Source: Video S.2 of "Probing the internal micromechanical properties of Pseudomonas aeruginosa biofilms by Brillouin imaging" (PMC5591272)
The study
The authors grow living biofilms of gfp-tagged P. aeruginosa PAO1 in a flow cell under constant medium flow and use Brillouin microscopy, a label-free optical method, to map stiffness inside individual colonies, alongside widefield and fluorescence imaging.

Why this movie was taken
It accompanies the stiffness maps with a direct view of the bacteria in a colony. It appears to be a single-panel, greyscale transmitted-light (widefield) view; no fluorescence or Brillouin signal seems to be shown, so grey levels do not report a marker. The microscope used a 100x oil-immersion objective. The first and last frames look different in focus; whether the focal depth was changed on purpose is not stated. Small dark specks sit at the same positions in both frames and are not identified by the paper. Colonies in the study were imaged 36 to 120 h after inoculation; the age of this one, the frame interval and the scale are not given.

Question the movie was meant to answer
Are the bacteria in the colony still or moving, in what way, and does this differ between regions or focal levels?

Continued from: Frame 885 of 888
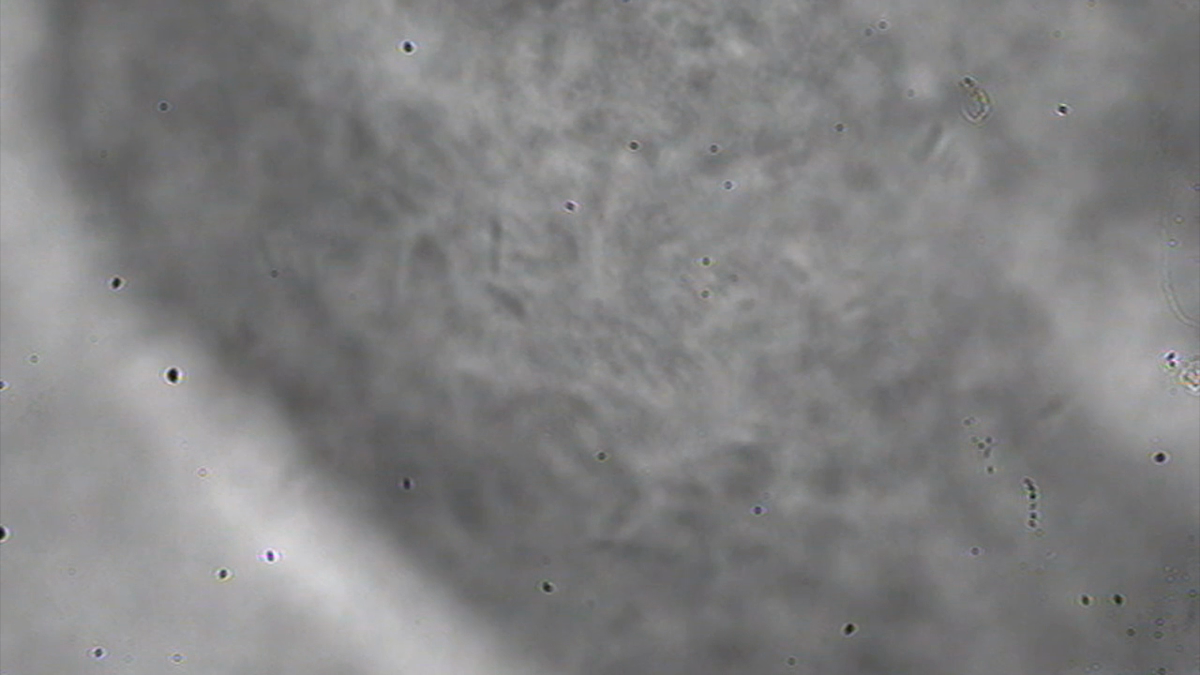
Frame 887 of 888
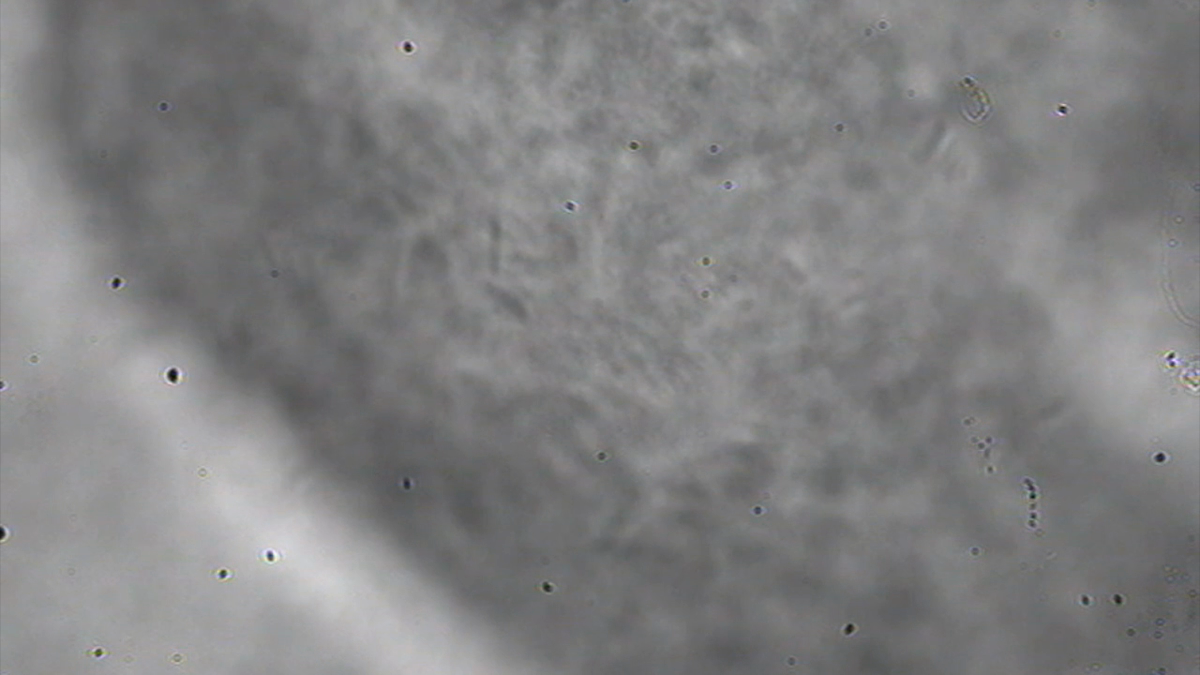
The bacteria in the upper interior hold their arrangement over this very short step: the upright and oblique rods near the centre keep their positions and angles, and the parallel strokes below them are still recognisable. That agrees with confinement by matrix and neighbours, but only two frames have passed, so even slowly moving cells could look still.

The more mobile rods toward the far pocket also remain where they were, with at most slight changes in contrast. They may be tilting or shifting a little in depth, though flicker could account for changes this small. The colony margin does not visibly move, and no cells are seen leaving.

Overall, the movie supports a cohesive colony in which most cells are immobile. Three kinds of movement stand apart from that: cells shifting without common direction in an enclosed core at the early focal levels, loose cells carried together by fluid along the outside, and a few rods rocking near the top. The first is the best candidate for active motility, but nothing here separates it from passive jostling in a softer space.

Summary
Pseudomonas aeruginosa lives here as a cohesive colony in which most rods are immobile, packed together and probably bound by secreted polysaccharide, DNA and protein, as known from other PAO1 work. The interior pattern changes mainly in synchronised bursts and stays still between them, so its turnover is probably focus stepping through layers of held cells. One region is different: from the early frames to about 300, bacteria in a sharply bounded core deep inside keep shifting while the cells around them stay fixed. It passes from view at about 320–340, probably as focus moves above it. Outside the margin, many rods are at first held near the glass. Later, loose cells drift together along the edge, nearly stop at about 435, creep back by about a cell length, then move forward again from about 540 and accelerate. Medium flow probably carries them, while the colony stays in place. A pocket at the far side is clear by about 401. Sharp texture contracts toward the centre, and from about 797 to 887 most upper interior cells hold still while a few rock near the pocket. No growth or dispersal was demonstrated.

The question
The movie largely answers this: mobility differs between regions and focal levels. At the early levels a core of cells moves without shared direction inside an immobile mass; at frames 217–237 the pattern correlation over 20 frames is about 0.36 in the core and above 0.9 around it. At the middle levels (for example 697–711) the whole visible interior is still. At the last level most cells are held and isolated rods rock or turn. Outside, some cells near the margin stay put, while loose cells share one direction and are probably carried by flow. Focus and time change together, so it remains possible that the core quietened rather than being left behind. Without a frame interval or single-cell tracks, swimming, twitching and passive jostling within it cannot be separated.

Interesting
First, the moving core surrounded by immobile cells resembles PAO1 microcolonies in which swimming cells fill a Psl-poor cavity at the lower centre before dispersal (PMC2654510). Confidence is high that the core is more mobile, low to moderate that it is a pre-dispersal cavity. Fixed-focus imaging of flagellar and pilus mutants with Psl and DNA staining, paired with Brillouin maps of the same spot, would test whether mobile regions are softer.

Second, the fluid outside stalls, reverses slightly and restarts between about 435 and 545 without displacing the colony. Confidence is moderate to high that this is flow, because many cells share it. Tracer beads and a pump record would confirm it and show how much flow enters the far pocket, which may be a notch or a cavity.

Third, cells in the upper interior look elongated and locally parallel (frames 773–887), unlike the dotted grain seen before, and a few rods rock beside held neighbours. Rods may lie flatter near the top, with patchy confinement at a scale of a few cells. Confidence is low to moderate, since defocus can stretch shapes. Confocal stacks of the GFP-tagged cells could measure orientation and movement with depth.

